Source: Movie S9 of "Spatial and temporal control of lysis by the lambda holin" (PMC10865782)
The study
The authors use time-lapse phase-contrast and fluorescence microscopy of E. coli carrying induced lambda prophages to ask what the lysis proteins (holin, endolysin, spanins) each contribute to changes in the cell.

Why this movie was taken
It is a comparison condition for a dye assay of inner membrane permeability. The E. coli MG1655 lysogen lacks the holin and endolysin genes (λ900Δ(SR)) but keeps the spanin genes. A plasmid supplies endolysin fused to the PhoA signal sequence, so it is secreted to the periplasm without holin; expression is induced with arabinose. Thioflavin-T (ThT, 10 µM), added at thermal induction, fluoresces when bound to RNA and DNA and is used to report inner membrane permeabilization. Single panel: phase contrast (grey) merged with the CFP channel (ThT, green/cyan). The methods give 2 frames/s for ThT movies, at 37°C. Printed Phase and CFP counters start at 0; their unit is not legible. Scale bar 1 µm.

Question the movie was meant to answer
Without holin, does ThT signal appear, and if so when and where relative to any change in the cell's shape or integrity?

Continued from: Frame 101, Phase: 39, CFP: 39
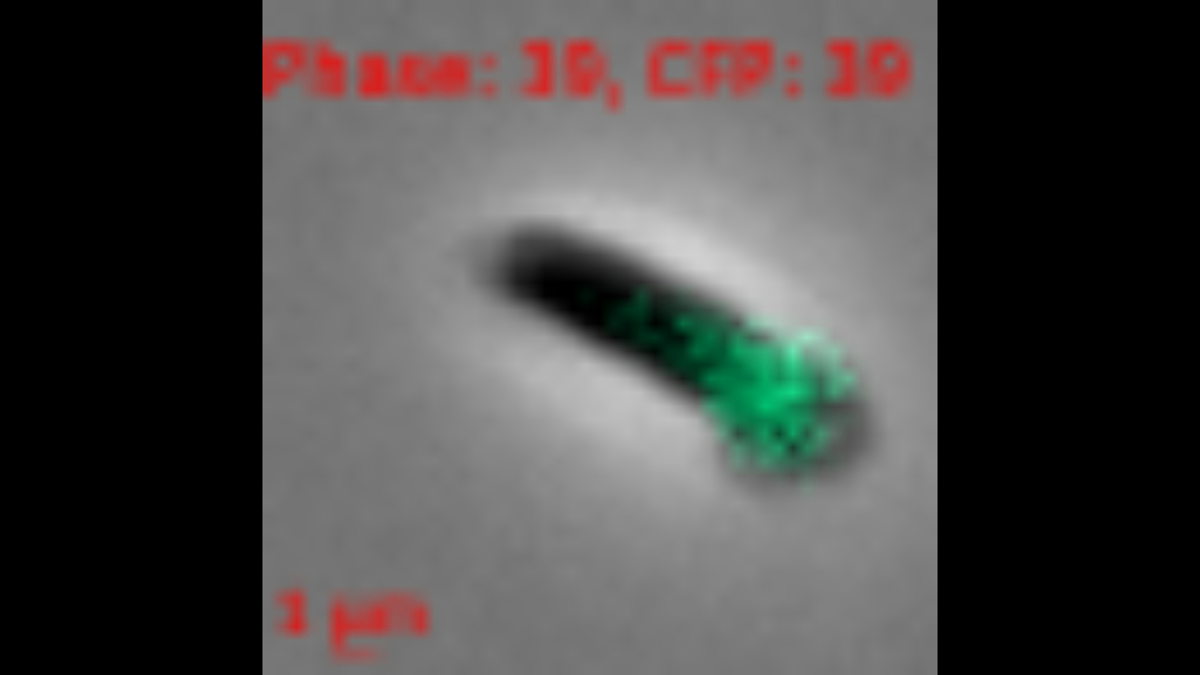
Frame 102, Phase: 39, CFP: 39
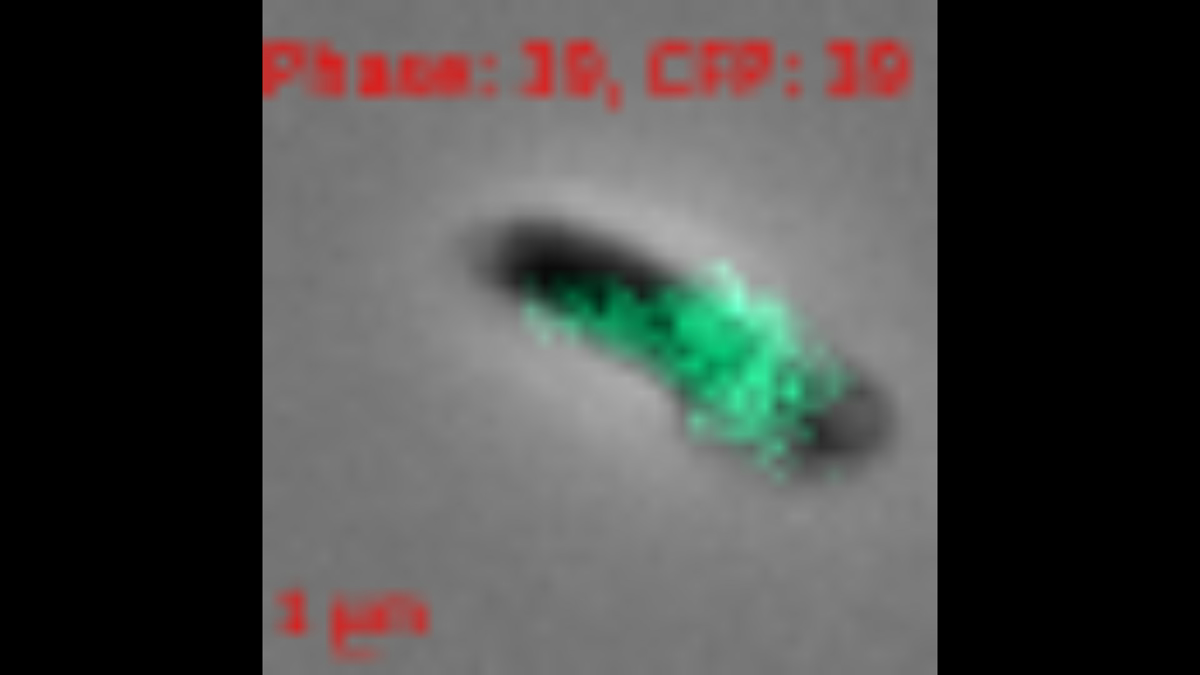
The failed end now empties: the cytoplasm over roughly the last third of the cell loses most of its phase density within less than one count, while the rest stays dark behind an abrupt edge. ThT binding advances past mid-cell and its total reaches nearly twice that of the previous frame. Dye is probably entering through the torn end and meeting RNA and DNA progressively farther along the rod, while soluble contents dilute or escape. The opposite pole is still dense and the least labelled part.

The failed segment widens and extends outward, ending in a round grey compartment with little ThT. This compartment is clearly denser than the pale bulge was before the burst, so cytoplasmic material, probably protein, has entered it, but few nucleic acids have. Its membrane may still be partly closed.

ThT remains strong over the emptied segment, which suggests that nucleic acid stays behind where much of the other material has gone. ThT also appears slightly outside the rod's edges, but phase and CFP may be offset while the cell moves, so this is not firm evidence of escaping nucleic acid.

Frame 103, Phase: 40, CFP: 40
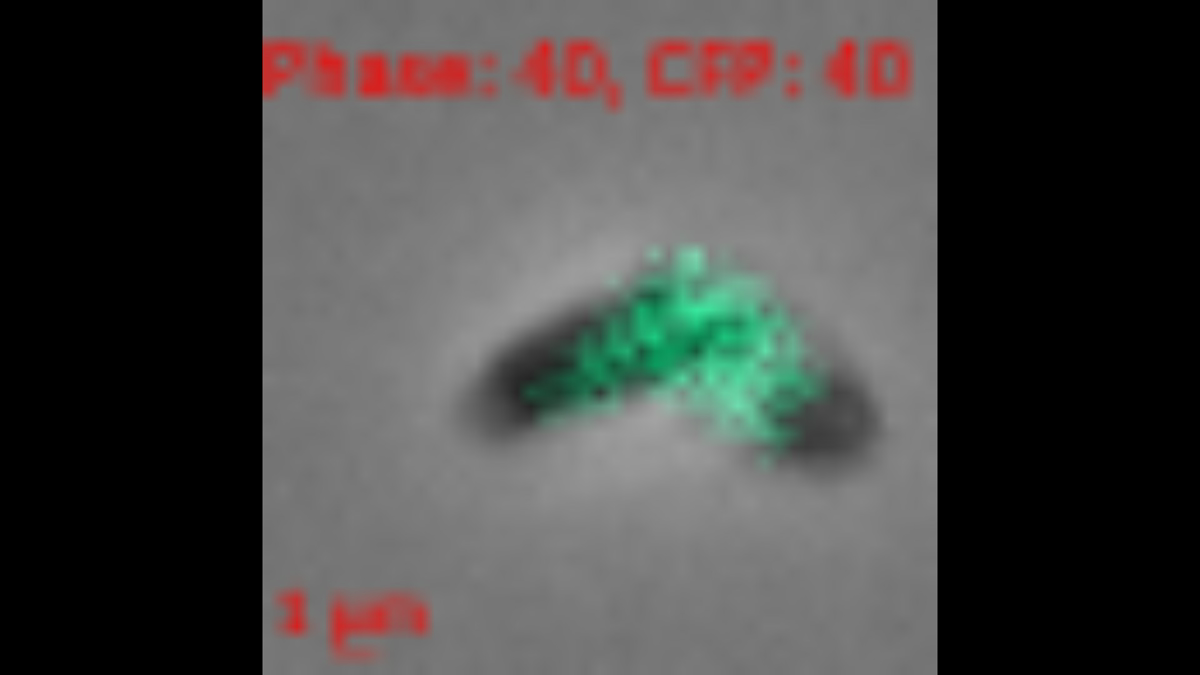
The breached cell loses its rigidity and folds: the denser half swings around so that the rod bends sharply near mid-cell, within about one count. A rod is normally held straight by turgor pressing on intact peptidoglycan, so the breach has probably removed the pressure while endolysin has left too little wall to resist bending. Recoil from escaping contents, or release from the surrounding support, could supply the push.

The dense half fades to grey, so loss or dilution of cytoplasm now reaches the whole cell. Its broken end begins to split, with a dark knot on the outer side of the bend and a dark strand on the inner side. The envelope may be tearing open there. ThT binding persists on both sides of the bend but thins out before the far pole's tip. About two fifths of the signal now lies outside the dense remains, much of it in the pale segment between the fold and the terminal compartment. Nucleic acid is therefore probably retained, perhaps as a tangled nucleoid, after most other material has left that segment.

The terminal compartment stays round and grey with little ThT, so it has not visibly burst.

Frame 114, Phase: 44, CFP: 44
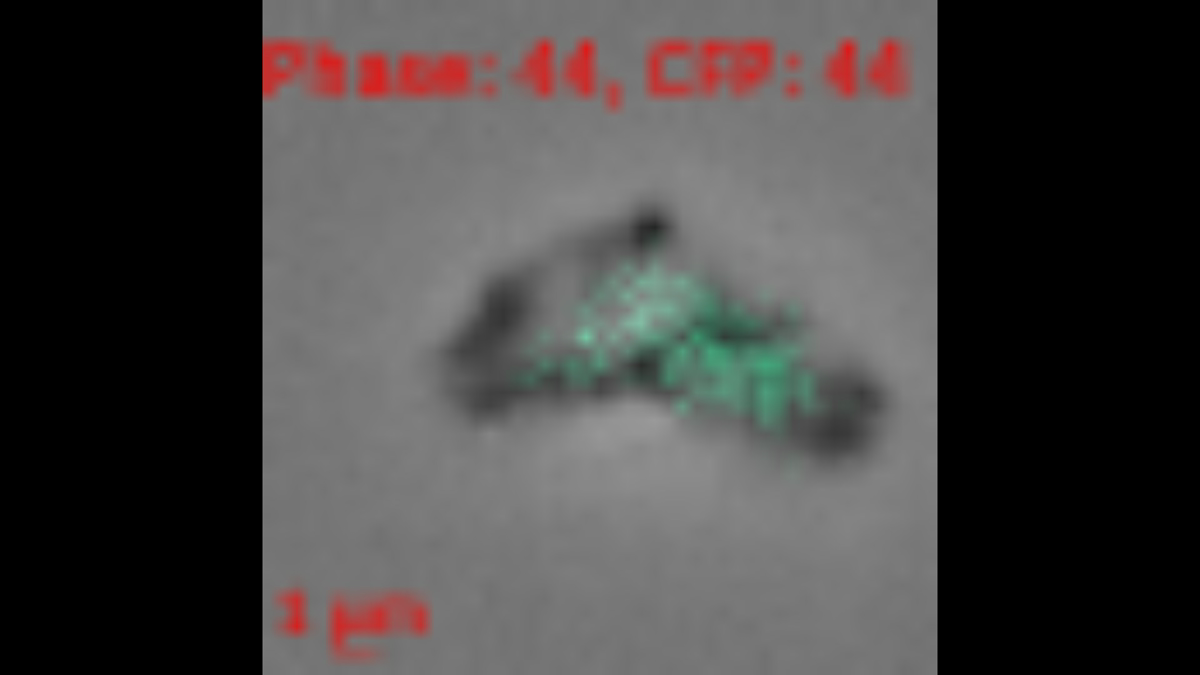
The cell finishes collapsing into a ghost. Within about one count the far half opens at the bend and stops being a dense rod, and over the next three counts it spreads outward into a wide sac whose interior clears until mainly a dark, uneven rim remains. The remaining wall has probably lost the ability to hold a rod there, while cytoplasm escapes or is diluted. The spanins are present and could be helping to open the outer membrane, but the movie cannot separate that from mechanical tearing.

The dark knot on the outer side of the bend condenses into a compact dot and moves outward with the expanding rim. It sits at one lip of the opening, so it is probably gathered or curled membrane at a torn edge.

ThT signal falls to about a quarter of its peak and withdraws from the far pole toward the bend and the failed half. Loss of RNA or DNA would fit, although bleaching or dilution could contribute. The remaining signal suggests that some nucleic acid is retained. The terminal compartment keeps its grey density but loses its round outline toward the end, becoming lobed, so it is perhaps beginning to crumple.

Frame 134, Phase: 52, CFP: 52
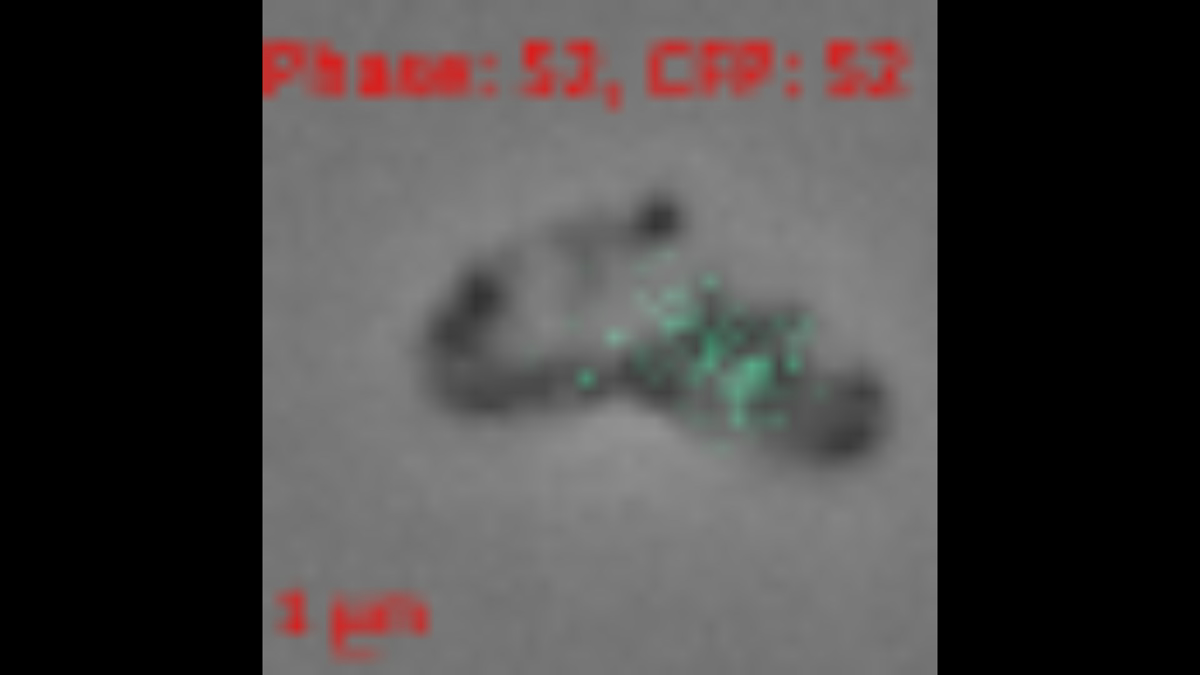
The burst cell is now a slowly relaxing ghost that keeps losing ThT signal. Over about eight counts the signal falls to under a third of its value at the start of the interval. It clears from the sac and thins to scattered patches, mostly in the failed half. That fits RNA or DNA diffusing out or being degraded, with the remainder perhaps held as a tangled nucleoid. Bleaching probably contributes, and display thresholding could make the dimmer sac appear to empty first.

The sac's dark rim relaxes slightly outward around its clear interior, mostly in the first two counts, so the envelope persists as a slack shell with no sign of restored turgor. A pale gap separates the dark dot from the failed half, and the rim runs up to the dot. The gap is therefore a possible exit for contents, though phase contrast cannot prove an opening.

The terminal compartment stays lobed and dark-rimmed rather than rounding up again, which suggests that its membrane is slack. It still holds little ThT signal.

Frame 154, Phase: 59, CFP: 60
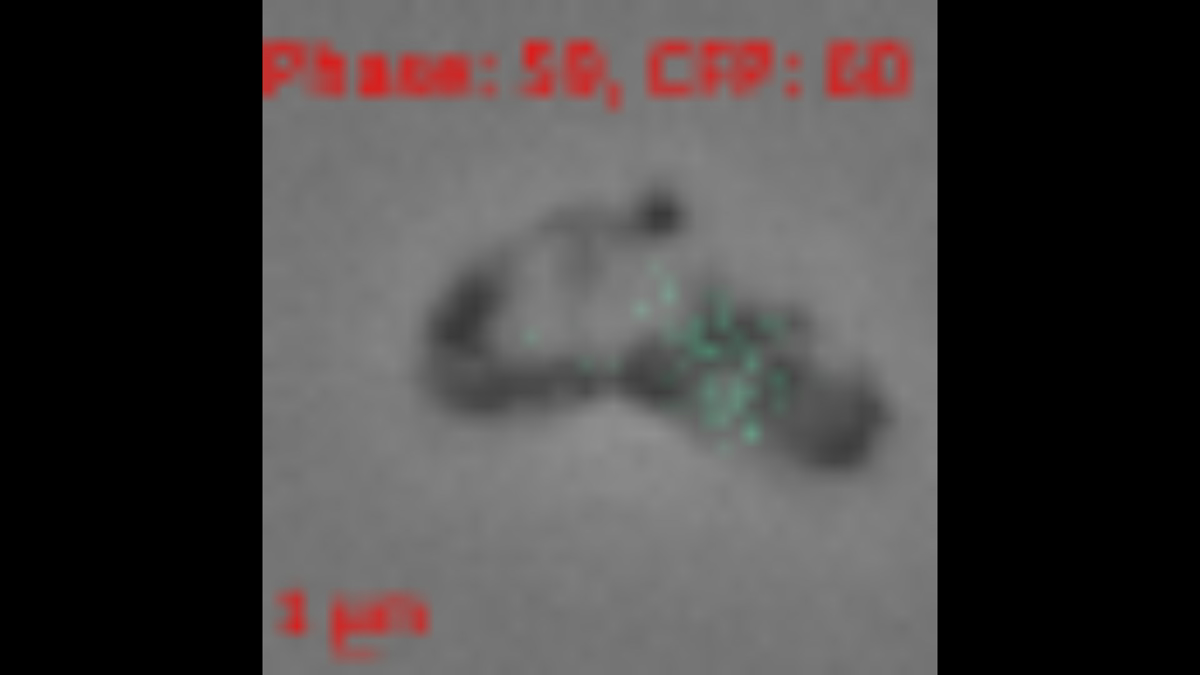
The ghost is now mechanically spent, and it keeps slowly losing ThT signal. Over about seven counts the signal drops to roughly a quarter of its value at the start of the interval and breaks up in the failed half but stays centred there. Individual patches flicker near the detection limit and cannot be followed as pieces of nucleic acid. The decline fits RNA or DNA diffusing away or being degraded, although bleaching would look the same. The persistent core may be nucleoid DNA too large or tangled to leave quickly.

The sac keeps its clear interior and dark rim, and the dot and the pale gap beside it stay in place. The envelope therefore neither reseals visibly nor breaks into fragments.

The terminal compartment changes only modestly: its interior becomes more evenly grey while its outline stays angular. It does not darken, so there is no sign that it is taking in material, and slow slackening is more likely, though tilt or focus could contribute. With little ThT there, nothing indicates that nucleic acid has moved into it.

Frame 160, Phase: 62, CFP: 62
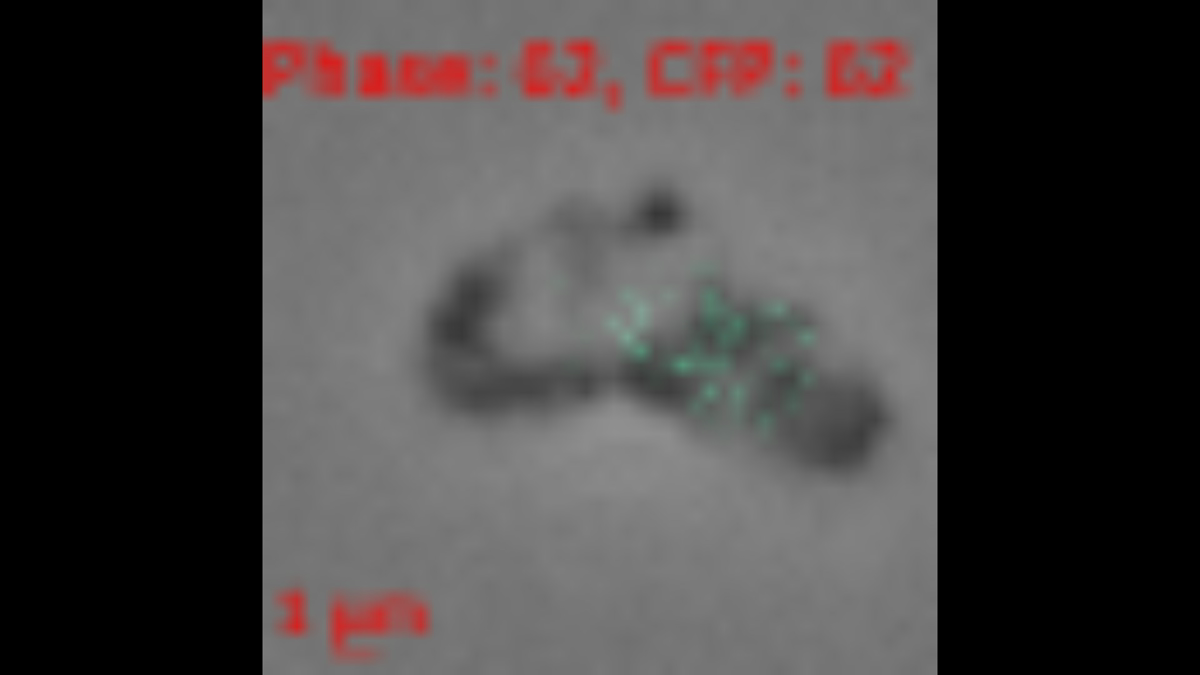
The ghost stays open and slack, with no further mechanical event over about two counts. The sac, the dark dot and the terminal compartment hold their places, and the failed half keeps its uneven density, so the envelope neither reseals nor breaks apart. Only at the end does the rim between sac and dot look fainter, which could be membrane slackening or a slight focus change.

ThT signal stays centred on the failed half without clear further dimming. Its patches rearrange in every frame, including a few near the bend, so they do not show nucleic acid moving. The persistence fits residual DNA or RNA trapped in the remnant, and any continuing loss is too slow to see here.

The order therefore stands: without holin, the envelope deformed long before any detectable ThT, which appeared only with the abrupt failure at the bulged pole. This fits membrane rupture after wall weakening by endolysin.

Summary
Secreted PhoA-endolysin can attack peptidoglycan without holin opening the inner membrane, so the wall may fail first and the membrane may tear later. From clock 0 this cell kept a dense cytoplasm beside a pale polar bulge, probably swollen periplasm under outer membrane, with no detectable ThT. Through count 39 the bulge stayed nearly constant while the rod steadily rounded: its dense cytoplasm shortened by about 12% and widened by about 7%, so its estimated volume hardly changed. Within count 39 the bulged end failed abruptly: still-dense cytoplasm pushed into the bulge as ThT binding appeared there, and then that third of the cell emptied as ThT spread along the rod and peaked. By count 40 the rod had folded near mid-cell, as expected if turgor was lost across a weakened wall. By about 44 the far half had opened into a cleared, slack sac. ThT fell to about a quarter of its peak by 44 and a few percent by 60, leaving patches in the failed half, through nucleic acid loss, bleaching or both. The counts are probably seconds. Wall cutting and spanin action were inferred, not seen.

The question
Yes, ThT signal appears without holin, but only at catastrophic failure. The cell is already deformed at 0, and ThT stays undetectable through the last intact frame at 39. Later frames at 39 show ThT first at the bulged end, then past mid-cell; at 40 it fills much of the folded cell. Deformation and slow rounding therefore precede detectable permeabilization, which coincides with loss of integrity. The paper's lambda-infected comparison cell (Movie S7) differs: ThT spots become numerous along a rod that is still intact several counts before it bursts. Dye can therefore become visible before bursting there, which fits inner membrane opening ahead of envelope failure.

The movie answers this clearly for this cell at this detection limit, but only partly overall. Bulge formation precedes the recording, and rupture and first ThT share one frame. An intact outer membrane or the display threshold could hide weak early entry, and the two movies may be scaled differently. One cell also cannot establish how typical this order is.

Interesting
1. *The whole rod rounds up before rupture.* From 0 to 39 the cytoplasm shortens at a steady rate of about 0.3% per count as it widens, and patches inside it move in proportion to their distance from the bulge. This looks like a constant-volume change of shape under a weakening wall, as when secreted endolysin turns rods into spheres in Movie S2. Confidence is high for the shape change and moderate for the cause; a tilt would need to reach nearly 30° and would not widen the rod. Test with catalytically inactive endolysin, a labelled wall and a cytoplasmic volume marker.

2. *The terminal compartment takes in dense material but little ThT.* It is much darker after the burst than the bulge was before, becomes lobed by about 44, and persists to the end. Protein may have entered it while nucleic acid was held back, or the membrane around it may be separate. Confidence is moderate that it filled, since the phase halo also collapses; its identity is uncertain. Test with inner and outer membrane markers plus periplasmic and cytoplasmic fluorescent proteins, and repeat without spanins.

3. *ThT outlasts the dense cytoplasm in the failed half.* Signal is strong where phase density has already dropped, and its last patches stay there. Nucleoid DNA may be trapped after protein and RNA leave. Bleaching alone seems unlikely, because in the spanin-mutant comparison (Movie S8) signal in cells that kept their contents held for about 50 counts; illumination may differ, and part of that display is saturated. Confidence is moderate for the asymmetry and low for the cause. Test with a labelled nucleoid protein such as HU, RNase or DNase treatment, and bleaching controls.

